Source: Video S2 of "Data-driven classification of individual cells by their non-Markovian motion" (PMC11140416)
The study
The authors film single cells of the biflagellate green alga Chlamydomonas reinhardtii (wild-type strain CC-1690) swimming in a thin chamber, track the cell centres, and test whether a motion model fitted to the tracks can sort cells by how they swim.

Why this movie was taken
It is one of two example videos with enough resolution to see the flagella as well as the cell position. One live, unlabelled cell is confined between two glass plates about 10 µm apart, similar to the cell diameter; the glass is coated with a polyacrylamide brush against sticking. Illumination is red light (>610 nm). Imaging is phase contrast, 40× objective, focused midway between the plates; there is no fluorescent marker. The white halo around the cell is typical of phase contrast. Single panel, 500 frames per second (2 ms per frame), printed clock from 0 to 600 ms. Scale bar 10 µm.

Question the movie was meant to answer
How do the two flagella of this confined cell move relative to each other, and how does the cell body move meanwhile?

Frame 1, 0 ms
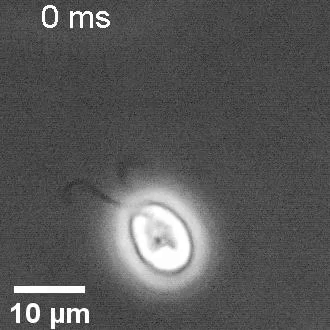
This is a single *Chlamydomonas* cell, an alga that swims by pulling itself forward with two flagella rooted side by side at its anterior pole. In each flagellum, dynein motors slide the microtubule doublets of the axoneme against one another, and the resulting bends travel from base to tip. In free-swimming cells the pair usually beats like a breaststroke at about 50 Hz, interrupted by slips when one flagellum runs ahead. At this scale viscosity overwhelms inertia, so the body moves only while the flagella push on the fluid, and unequal beating should turn it. At 2 ms per frame, each beat of about 20 ms is sampled roughly ten times, enough to test whether the two stay in step between plates that nearly touch the body.

At this instant the oval body, about 10 by 7-8 µm, has its flagellar pole at the narrow end from which both flagella emerge. One flagellum reaches out to the side and curls back near its tip, as at the start of a power stroke. The other is a small, faint hook close to the pole, out of focus, with a similar curl but less extended, as if still finishing its recovery. The two therefore look out of step, but one frame cannot establish phase, synchrony or swimming direction.

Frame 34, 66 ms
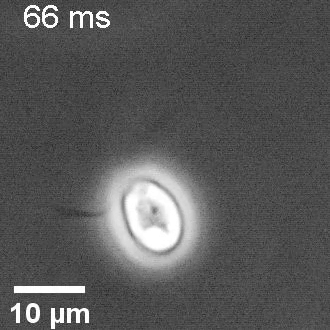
The cell swims flagella first with a breaststroke whose two sides are out of step, so it moves in a forward-and-back, rocking way. It advances about 3.3 µm net in 66 ms (roughly 50 µm/s): 1.8 µm by 14 ms, then two backward slips of 0.5-1 µm (14-24 and 36-48 ms) that undo most of the gain between them, then about 2 µm more. The slips fall while the flagella are recovering, as expected where viscous drag stops any coasting.

Both flagella can be followed on opposite sides of the pole, though the partner is faint. In the first two beats, about 22 ms each (45 Hz), the clear flagellum sweeps back first and the partner trails by roughly a fifth to a third of a beat. The pole turns away from the clear flagellum during its power stroke, then swings back by 27-39° as the partner finishes its own stroke and the clear one recovers. This links the rocking to unequal timing.

The third beat is different. The clear flagellum starts its power stroke at 44 ms, bends again at 52-56 ms without a full recovery, and only then completes the sweep near 68 ms. For much of this time both flagella are spread to opposite sides, rocking is smaller and the body makes its last advance. Beat timing is therefore irregular, for a reason the movie does not show.

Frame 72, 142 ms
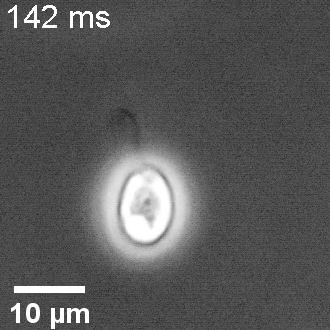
The cell spends the first half of this interval turning far more than advancing, then swims more directly as its two flagella change from taking turns to pulling together. Its anterior pole swings nearly 30° toward the clear flagellum by 78 ms, about 50° away by 90 ms and 35° back by 102 ms, while the body gains only about 0.5 µm. The clear flagellum sweeps back at 80-92 ms and again at 102-112 ms, turning the pole away each time. Its faint partner is curled ahead at about 90-94 and 110-114 ms, and lies out on the other side at 70-78 and 96-104 ms, when the clear one is recovering and the pole swings back. The partner's power stroke therefore accompanies the return swings, as in alternating strokes.

From 122 to 134 ms both flagella are spread to opposite sides while the clear one sweeps. The rocking nearly stops, and the body advances about 1.4 µm between 118 and 134 ms before slipping back about 0.7 µm as the flagella recover. Successive recoveries of the clear flagellum are 20-22 ms apart, a beat of about 48 Hz, so the change is in the relative timing of the pair rather than in beat rate. In other *Chlamydomonas* work, fibres linking the basal bodies help coordinate the pair; whether that coupling changes here is unknown.

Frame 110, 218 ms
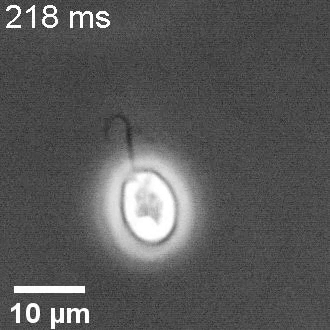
The cell is now rocking in place because its two flagella take turns: after 76 ms its body has moved only about 0.4 µm net, shifting back and forth within roughly 1 µm, while its axis swings about 30-45° from one side to the other. The straighter swimming seen just before has not lasted. The clear flagellum sweeps back at about 144-154, 168-182 and 196-206 ms, and the pole turns away from it each time.

The faint partner does the opposite. It waits stretched ahead of the pole at 148-156, 174-186 and 202-208 ms, while the clear flagellum is out to the side, then sweeps back at about 158-164, 188-192 and 210-216 ms while the clear one recovers across the front of the pole. The pole swings back during the partner's stroke. The two power strokes are roughly half a beat apart for three successive beats, so this is near-antiphase beating rather than a single slip.

The cycle lasts about 25-27 ms, near 39 Hz, slower than the beat up to 142 ms. In the *ptx1* mutant, antiphase beating is instead faster than the breaststroke [PMC7616080], so this is probably not simply the same gait. Here one flagellum's pull seems to be spent on turning the body and on its partner's recovery drag.

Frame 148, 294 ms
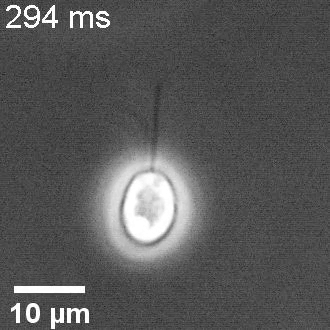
The cell's rocking dies away and it stops making headway because one flagellum halts after recovering. Until about 262 ms the alternation continues: the clear flagellum sweeps back at 220-232 ms, its faint partner sweeps at about 236-244 ms, and the anterior pole swings about 40° toward the clear flagellum by 244 ms and back again by 262 ms. From 268 ms the axis stays within about 10° of one heading, with almost no net body displacement.

The clear flagellum folds over in recovery at 262-270 ms and unfolds forward, but the next power stroke does not follow. From about 280 to 294 ms it stays extended ahead of the pole, nearly straight and about 12 µm long, in every frame. It is therefore truly held, for most of a normal beat. The partner is a faint curved line beside it that bends slowly toward the side where the clear flagellum used to sweep, so it probably beats partly out of the focal plane. With no full stroke under way, both the turning torque and the thrust disappear.

Known shock responses also bring both flagella forward, but they use a symmetric waveform that drives backward swimming [PMC11621555], and neither is seen here. What stops the stroke is not shown. The cell's internal pattern changes little, so a large body roll does not explain the pause.

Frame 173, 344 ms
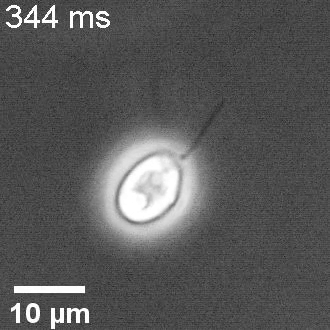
The cell resumes swimming after its brief stall, gaining about 2.6 µm in 50 ms while its axis turns about 30° to one side. Most of this comes in one burst, about 2 µm between 302 and 320 ms. The faint partner sweeps first, from about 296 to 310 ms. The straight flagellum, held ahead until about 300 ms, then sweeps at 302-312 ms. Both appear to travel toward the same side of the pole, and the pole turns some 30° away from that side, so their torques add instead of alternating.

Both then recover. The sharper flagellum folds at 314-322 ms, the two reach forward in a narrow V by 328 ms, and the body slips back about 0.7 µm, which fits recovery drag at low Reynolds number. From 328 to 344 ms the sharper flagellum is again held nearly straight ahead, while its partner slowly sweeps back toward that same side and fades. The body creeps forward about 0.9 µm and turns only a few degrees.

The cell therefore repeats a sequence in which one flagellum pauses ahead and the other strokes before it. The one-sided appearance probably means the beat planes are tilted relative to the focal plane. Renewed headway argues further against a shock response, and the cause of the pauses is not visible.

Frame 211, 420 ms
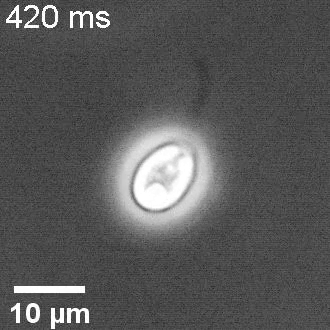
The cell moves in a forward-and-back pattern, making about 2.6 µm net headway in 76 ms while its anterior pole swings out and returns almost to its starting heading, and its body rolls. It first advances about 1.5 µm as the held flagellum finally sweeps (346-356 ms) and the pole turns roughly 30° away from it. The flagellum folds in front of the pole at 356-360 ms, and by 370 ms the body has slipped back by nearly the same amount. At low Reynolds number that reversal fits recovery drag cancelling a power stroke's gain, not coasting or a shock response.

One flagellum is then held ahead once more, at about 366-386 ms, while its faint partner sweeps at 374-382 ms and the body regains about 1.4 µm. Both flagella blur near 392-398 ms as the cell's internal pattern passes through a nearly left-right symmetric view at 380-400 ms. This fits the body rolling about its long axis and carrying the beat planes through the focal plane, so the flagella cannot be identified across it.

From about 400 ms the flagella again lie on opposite sides. One sweeps back at 404-416 ms, and the pole swings about 45° away from it while the other recovers, arching in front of the pole at 412-416 ms. The body gains about 2 µm from 398 to 420 ms, so two-sided, out-of-step beating has returned.

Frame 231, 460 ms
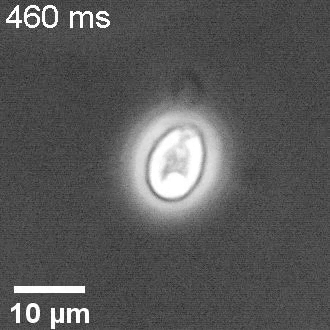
The cell now swims more steadily while rocking, and its flagella plainly take turns. One sweeps back at 420-430 ms while its partner curls through recovery in front of the pole, and the anterior pole turns about 35-40° away from the sweeping one by 428 ms. The partner then sweeps at 428-438 ms on the opposite side as the first recovers, and the pole swings back nearly 50° by 442 ms. The sequence repeats at 442-462 ms. The strokes are close to half a beat apart, and the period of about 20-22 ms gives a beat near 47-50 Hz.

The body advances about 2.7 µm in 40 ms, nearly 70 µm/s, with no clear backward slip. About 1.3 µm of this comes in 10 ms, during the partner's stroke near 426-436 ms. Staggered strokes probably let one flagellum's pull offset the other's recovery drag, so alternation need not prevent headway.

In other work, wild-type cells mostly beat in step with brief slips, whereas the *ptx1* mutant holds true antiphase for longer [PMC7616080]; this cell shows near-antiphase although it is wild type. Its internal pattern is now close to a mirror image of that seen before the body rolled, as after about half a turn, so the two flagella may have exchanged sides.

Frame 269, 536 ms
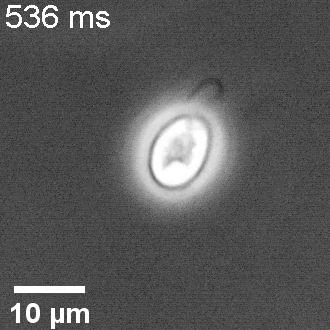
The cell keeps rocking, but its forward progress fades: it gains about 1.8 µm by 498 ms, then almost nothing through 536 ms. Its anterior pole still swings through roughly 31-41°, slightly more than at first, so the flagella go on producing torque while their strokes no longer add up to net thrust.

The alternation itself does not falter. In each beat the sharper flagellum sweeps back (about 462-472, 482-492, 502-510 and 522-530 ms), turning the pole away from it. It then arches through recovery in front of the pole while the faint partner sweeps out on the other side and the pole returns. The two stay close to half a beat apart, and the sweeps repeat every 20 ms, so the beat holds steady at about 50 Hz. Loss of headway therefore does not come from losing this rhythm.

The stroke shape does change. At 484-486 ms the sharper flagellum is already nearly straight and well out to the side, but at the matching point of a later beat, 524 ms, it is still hooked and closer to straight ahead. Its recovery also carries it farther across the midline, and its sweep ends less far back. A shorter, more forward stroke could leave the power-stroke gain balanced by recovery drag. A change in beat plane could also explain this.

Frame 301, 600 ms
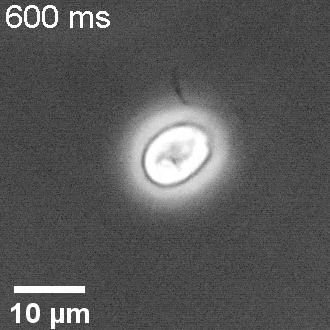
The cell goes on rocking without headway, and its beat slows: its body ends about 0.7 µm from where it was at 536 ms, having drifted slightly backward. The anterior pole swings about 44° at first (540-552 ms), then about 38° and 30° on later swings, and roughly 30° again between 590 and 600 ms. The flagella are therefore still generating torque, but with almost no net forward thrust.

The sharper flagellum sweeps back at about 546-554, 570-576 and 594-600 ms, and each time the pole turns away from it. These sweeps are 24 ms apart, against about 20 ms up to 536 ms, so the beat drops from about 50 to 42 Hz. The faint partner still takes its turn while the sharper one recovers: it lies ahead and then out on the other side at 556-566 ms and again at 580-592 ms. Their offset drifts away from a clean half beat.

The slowing is clearest in the last beat. After recovering at 578-584 ms, the sharper flagellum stays stretched ahead of the pole, only slowly leaning outward, until about 594 ms before it sweeps. It seems to delay its power stroke, as it did in the stall near 290 ms, but only for about 10 ms. Overall, this cell mostly beats out of step, often close to antiphase, and shifts between swimming, rocking in place and pausing.

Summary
*Chlamydomonas* swims by using dynein-driven bends in two anterior flagella to pull fluid backward. At its size viscosity rules, so the body advances only when power strokes outweigh recovery drag, and unequal strokes turn it. This confined cell moved flagella first about 12 µm net in 600 ms, roughly 20 µm/s, in bouts. It advanced about 5 µm by 142 ms, first with a lagged breaststroke, then with alternating strokes, and most directly at 118-134 ms when both flagella were spread. From 142 to about 262 ms the flagella beat nearly in antiphase at about 39 Hz and the cell rocked 30-45° in place. It then stalled until about 300 ms while one flagellum was held straight ahead. Swimming resumed with a 2 µm burst by 320 ms, followed by forward-and-back motion to about 400 ms, during which the body rolled. From 420 to 460 ms it swam fastest for its duration, near 70 µm/s, with alternating strokes near 50 Hz. Headway faded after 498 ms although the alternation continued, and the beat slowed to about 42 Hz by 600 ms.

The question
The movie answers this largely. The flagella do not keep a mirror-symmetric breaststroke. The partner trails by a fifth to a third of a beat in the first two beats, alternates with the clear flagellum at about 78-118 ms, and is roughly half a beat away at 142-262 ms and close to half a beat at 420-536 ms. Between these come moments when both are spread (50-66 and 122-134 ms), and a period (280-390 ms) when one flagellum is repeatedly held ahead while both appear to sweep toward the same side. The body follows these strokes: the pole turns away from whichever flagellum is sweeping, and the body slips back by 0.5-1.5 µm when recoveries dominate (14-24, 36-48, 134-144, 156-174, 318-330 and 354-370 ms). In the paper's other example cell, both flagella beat in step at about 47 Hz and the pole hardly rocks, though that cell barely moves. The partner is faint, so exact phase is uncertain, and flagellar identity is lost while the body rolls.

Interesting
1. The cell changes between swimming, rocking and stalling within about 100 ms without an obvious external trigger. Near-antiphase beating goes with rocking in place at 142-262 ms but with fast swimming at 420-460 ms, so phase alone does not set headway; stroke shape probably matters too. I am fairly sure of these motions, less of their cause. Known antiphase beating belongs to the *ptx1* mutant and is faster than its breaststroke [PMC7616080], unlike here. Tracing waveforms in many confined and unconfined wild-type cells, and in *vfl* mutants with defective basal-body fibres, would test whether confinement or basal coupling is responsible.

2. A nearly straight flagellum is held ahead of the pole in every frame at about 280-300, 328-344 and 366-386 ms, and more briefly at 584-594 ms. These are real delays of the power stroke, not a sampling effect, and I am fairly confident of that. Whether calcium or contact with the glass causes them is unknown; calcium imaging or chelation, and chambers of different depth, would test it.

3. The heading shifts by about 60° between 294 and 356 ms, when both flagella sweep toward the same apparent side, and the internal pattern then becomes nearly its own mirror image between about 360 and 440 ms. This fits a roll of about half a turn, after which the flagella may have exchanged sides. My confidence is moderate, because no eyespot identifies the flagella. Eyespot labelling across many cells would show whether turns and rolls occur together.

